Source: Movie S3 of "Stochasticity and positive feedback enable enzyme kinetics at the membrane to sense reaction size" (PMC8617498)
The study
The authors reconstitute soluble enzymes that act on membrane substrates, using purified proteins and artificial membranes with no cells, and measure their kinetics on membranes of different area and shape.

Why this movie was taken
It follows one lipid phosphatase, the phosphatase domain of OCRL (OCRL-PD, 50 nM), which converts PI(4,5)P2 to PI(4)P. The flat supported lipid bilayer contains 4% PI(4,5)P2. The greyscale signal is 20 nM Cy3-DrrA, a fluorescent sensor that binds the product PI(4)P, so brightness reports PI(4)P on the membrane. Chromium lines on the glass divide part of the bilayer into 5 × 5 µm corrals (grid, left); lipids diffuse within a corral but cannot cross its barriers. The strip on the right is unrestricted free bilayer. Both regions share the same solution and are imaged together, by TIRF microscopy. The printed clock, read as min:s, runs from 00:00 to 08:10 over 50 frames, about 10 s apart if evenly spaced. Scale bar 10 µm.

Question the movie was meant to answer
How does the product signal change over time in the corrals and in the free bilayer, and how do the two regions compare?

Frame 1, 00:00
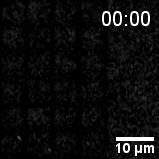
OCRL's phosphatase domain is a soluble enzyme whose substrate lies in the membrane, so it must reach the bilayer from solution before it can remove the 5-phosphate from PI(4,5)P2 and leave PI(4)P. In cells, OCRL helps control these two lipids on endosomes, Golgi and plasma membrane; here the catalytic domain works alone, with no opposing kinase to restore the substrate. DrrA binds PI(4)P reversibly, so its recruitment should follow product formation, though with so little sensor in solution the signal need not stay proportional to product.

The chromium barriers keep each corral's lipids, and any enzyme bound there, within 25 µm², while the free bilayer can mix over a much larger area. Since both share the same solution, the comparison tests whether reaction size alone changes the kinetics. If visits are few and processive, or product recruits more enzyme, corrals could diverge; if many brief, independent visits do the work, corrals and free bilayer should keep pace.

At 00:00 the membrane carries almost no detectable PI(4)P: sensor signal is near background in both regions, with the corrals barely discernible between darker barriers. Conversion has therefore scarcely begun, and neither region has a clear lead.

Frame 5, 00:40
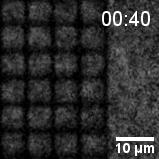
OCRL-PD is now converting PI(4,5)P2 throughout the membrane: DrrA recruitment climbs steadily from near background over these 40 seconds, with no obvious lag or sudden acceleration. PI(4)P appears in every visible corral within the same tens of seconds, and the free bilayer rises alongside, only about a tenth brighter.

That synchrony argues against a rare founding enzyme igniting each corral, since some corrals would then stay dark while others raced ahead. At 4%, a corral's exposed leaflet should hold roughly a million PI(4,5)P2 molecules, so many independent visits from the shared solution probably average out chance differences. Part of the modest corral-to-corral difference is frame noise, but part repeats between frames: one corral near the bottom is among the brightest in most of them, including the first. A difference present when almost no product exists is more likely uneven illumination or bilayer quality than a head start in catalysis.

The barriers stay dark because they carry no fluid bilayer. Lipids typically cross 5 µm in seconds, so product should mix within a corral between frames, and the grain is mostly noise. Sensor binding could also smooth the rise, so early catalysis may be faster than it looks.

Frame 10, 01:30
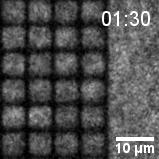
OCRL-PD keeps turning PI(4,5)P2 into PI(4)P across the whole membrane, but DrrA recruitment already climbs about a fifth more slowly than in the first 40 seconds, in corrals and free bilayer alike. A rate that is highest at the start and then eases fits simple turnover of a shrinking substrate pool, although slow capture of DrrA from solution could give the same curve. Strong product-driven recruitment of the enzyme would be expected to make the rise accelerate, and none is evident. The readout can show such acceleration: in a companion movie of this study with DrrA-OCRL, a fusion known to have positive feedback through PI(4)P binding (PMC9470164), the same 20 nM sensor climbs ever faster for minutes and the free bilayer leads the corrals. Weak feedback here could still be hidden.

All corrals advance together. A few are somewhat brighter than their neighbours, but none has raced ahead or stalled, which again favours many averaged enzyme visits over rare, processive ones.

The free bilayer keeps its excess of about a tenth. That could be a slight kinetic lead, but barrier blur and uneven illumination would also dim small corrals by a fixed proportion. Whether the regions level off together will help separate these explanations.

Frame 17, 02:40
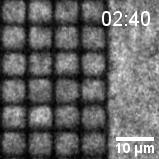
OCRL-PD is still producing PI(4)P in both regions, but DrrA recruitment slows further: it now climbs at about half its rate before 01:30, and these 70 seconds add only about a third of what the first 90 added. Continuous slowing without any preceding acceleration fits simple turnover of a shrinking PI(4,5)P2 pool, and gives no sign of strong product-driven recruitment. The sensor alone cannot prove depletion, because DrrA binding approaching its own equilibrium, or local loss of the 20 nM sensor from solution, would bend the curve too.

Corrals and free bilayer slow together. The free bilayer stays brighter by a roughly similar proportion, which looks more like an optical offset than a growing kinetic lead.

The corral near the bottom of the grid stays about a fifth brighter than the average corral. It might hold more product, but the free bilayer, where lipids should mix, also shows lasting broad patches, so uneven illumination is a plausible cause. No corral has been left behind.

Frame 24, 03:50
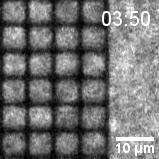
OCRL-PD has probably converted much of the accessible PI(4,5)P2, because DrrA recruitment is now approaching a plateau: its rate has halved again, and these 70 seconds add only about a tenth to the signal in both regions, small but well above the flicker of the regional averages. With no kinase to remake PI(4,5)P2, a true product plateau would be an end point, not a balance of opposing reactions. The sensor remains a caveat: at 20 nM, DrrA is probably far outnumbered by PI(4)P at full conversion, so its supply or binding equilibrium could flatten the signal before catalysis ends.

Corrals and free bilayer approach this level together, and the free bilayer's modest excess shows no clear growth. Confinement to 25 µm² therefore produces no visible change in the time course, as expected if many independent enzyme visits serve each corral. Individual corrals flicker by several per cent from frame to frame, as equal patches of free bilayer do, so this is noise and not product made or lost. The corral near the bottom keeps its excess of about a fifth throughout, which fits a fixed optical or bilayer difference better than a passing lead.

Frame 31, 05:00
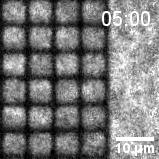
OCRL-PD now has little visible effect on the PI(4)P readout: DrrA recruitment creeps upward, adding only about 5% to the corrals over these 70 seconds and slightly more to the free bilayer. This is probably the tail of conversion, as enzyme visits meet membrane with less PI(4,5)P2 left. DrrA binds PI(4)P strongly in other work (PMC4081824), so slow sensor loading from a 20 nM supply could also produce a late creep after most catalysis is over.

The free bilayer's excess may be slightly wider than at 03:50. Brighter, grainier late frames make this uncertain, and no corral group has stalled, so it is weak evidence for a size effect.

The brighter corral near the bottom still exceeds the average by about a fifth, and two in the third row also stay bright. If all corrals began with the same lipid mix and are nearly converted, uneven illumination or bilayer quality explains this better than different enzyme histories.

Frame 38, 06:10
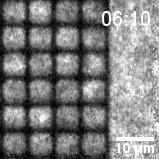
The PI(4)P readout has now essentially levelled off: over these 70 seconds DrrA recruitment shows no sustained gain in corrals or free bilayer beyond the flicker between frames. OCRL-PD has probably used most of the accessible PI(4,5)P2. The level also does not fall, as expected of a 5-phosphatase that leaves the 4-phosphate in place, so product is not consumed. The sensor's own limit could still help set this plateau, and DrrA exchange with solution may replace bleached dye.

The free bilayer is now about 15% brighter than the corrals, against about 10% in the first minute and a half. So small a drift is consistent with the free bilayer finishing slightly later, but a fading offset or sensor effect could also cause it, and it does not separate the two time courses. Brief bright spots appear inside single corrals, including the persistently brighter one near the bottom. Freely diffusing PI(4)P should spread across a corral within seconds, and similar grain appears in the free bilayer, so these are more likely noise than local bursts of catalysis; sensor clusters or adhering vesicles are possible.

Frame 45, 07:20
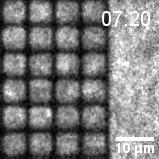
OCRL-PD produces no further visible change in the PI(4)P readout: DrrA recruitment stays level within frame-to-frame flicker in both regions, and the free bilayer keeps a similar modest excess. The plateau has now held for about two minutes, so a slow late phase of conversion looks less likely, although a sensor-limited ceiling would look just as flat.

Every corral remains in the same product-rich state. With one irreversible enzyme and no kinase, each should end at a level set by its starting PI(4,5)P2, whatever its history of enzyme visits. In other work, competing kinase and phosphatase with positive feedback form bistable patterns of the two lipids on such membranes (PMC9470164); nothing like that appears here.

The bright spot in the persistently brighter corral fades within about 20 seconds, and another appears near that corral's edge by 07:20. Neither stands out much from the changing grain of the free bilayer, so frame noise is the likeliest cause and a fixed membrane defect there is unlikely; a passing vesicle or sensor cluster cannot be excluded.

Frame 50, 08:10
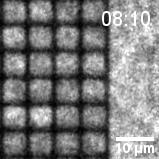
The membrane stays in its PI(4)P-rich end state: DrrA recruitment neither rises nor falls beyond flicker in corrals or free bilayer over these last 50 seconds. OCRL-PD has probably exhausted the accessible PI(4,5)P2, although this readout cannot exclude a sensor-limited ceiling.

Over the whole movie, both regions rise fastest at the start, slow continuously from the first minute or so and level off together, reaching half their final signal within about 5 seconds of each other, near 70 seconds. The free bilayer stays modestly brighter. Within this readout's precision, confining the reaction to 25 µm² neither clearly speeds nor slows OCRL-PD, and no corral diverges. That fits many independent enzyme visits acting on a shrinking substrate pool, without strong product-driven recruitment. Weak feedback, or processive visits numerous enough to average out, remain possible.

The bright spot at the edge of the brighter corral is gone within about 20 seconds, while the corral itself stays bright, so such spots do not explain its lasting excess. Uneven illumination or bilayer quality remains likelier.

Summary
OCRL-PD comes from solution to the bilayer and removes the 5-phosphate from PI(4,5)P2. The PI(4)P it leaves recruits Cy3-DrrA. With no kinase present, conversion runs one way. At 00:00 sensor signal is near background. By 00:40 PI(4)P is appearing in every visible corral and the free bilayer together, without an obvious lag. The rise is fastest at the start and already about a fifth slower by 01:30, when the signal is about 60% of its final level. It reaches about 80% by 02:40 and over 90% at 03:50, creeps until about 05:00 and is level by 06:10. It stays level to 08:10, with no loss of product.

The simplest reading is that many independent enzyme visits consume a shrinking substrate pool. Fast lipid mixing within each corral, inferred rather than seen, would average those visits. The movie shows sensor binding, not enzyme molecules or remaining PI(4,5)P2, so the plateau could partly reflect limited DrrA supply or equilibrium binding.

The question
PI(4)P signal rises, slows and levels off on nearly the same schedule in corrals and free bilayer. The frames at 00:00 and 01:30 show the shared rise, 03:50 the shared slowing, and 06:10 and 08:10 the shared plateau. Half the final signal is reached at about 67 seconds in corrals and 71 in free bilayer. The free bilayer is brighter from the first minute, by about 10% early and 16% late, so this is probably mostly optical. No corral stalls or diverges.

The movie answers the comparison clearly at this precision: confinement to 25 µm² has little or no visible effect on timing. A companion movie shows that a size effect would be visible: with DrrA-OCRL, which has product feedback (PMC9470164), the same sensor's rise accelerates and the free bilayer reaches half-signal about a minute before the corrals. The mechanism is answered only partly. The movie argues against strong product feedback or rare, highly processive visits, but weak feedback could be hidden by the sensor response.

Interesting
First, turnover must be high. If the signal tracks product, half-conversion takes a little over a minute. With roughly a million PI(4,5)P2 per corral, that is about ten thousand conversions per second, enough to smooth out chance. I am moderately confident, as a sensor lag would make catalysis faster still. Lower OCRL-PD doses and single-molecule dwell times would test whether corrals start to vary.

Second, one corral near the bottom stays about a fifth brighter in most frames, and already seems brighter at 00:00. Lasting patches also occur in the free bilayer, where lipids should mix, so illumination or bilayer quality is likelier than extra enzyme activity; confidence is moderate. An inert lipid dye and repeat reactions in the same corrals would separate these.

Third, the free bilayer approaches its plateau slightly later, reaching 90% of it about 20 seconds after the corrals. This runs opposite to the feedback movie and is uncertain, since a small drift in sensor signal would mimic it; confidence is low. Repeats, a second PI(4)P sensor and an enzyme-free control containing PI(4)P would test it. The bright spots inside corrals resemble the free bilayer's grain and are probably noise.

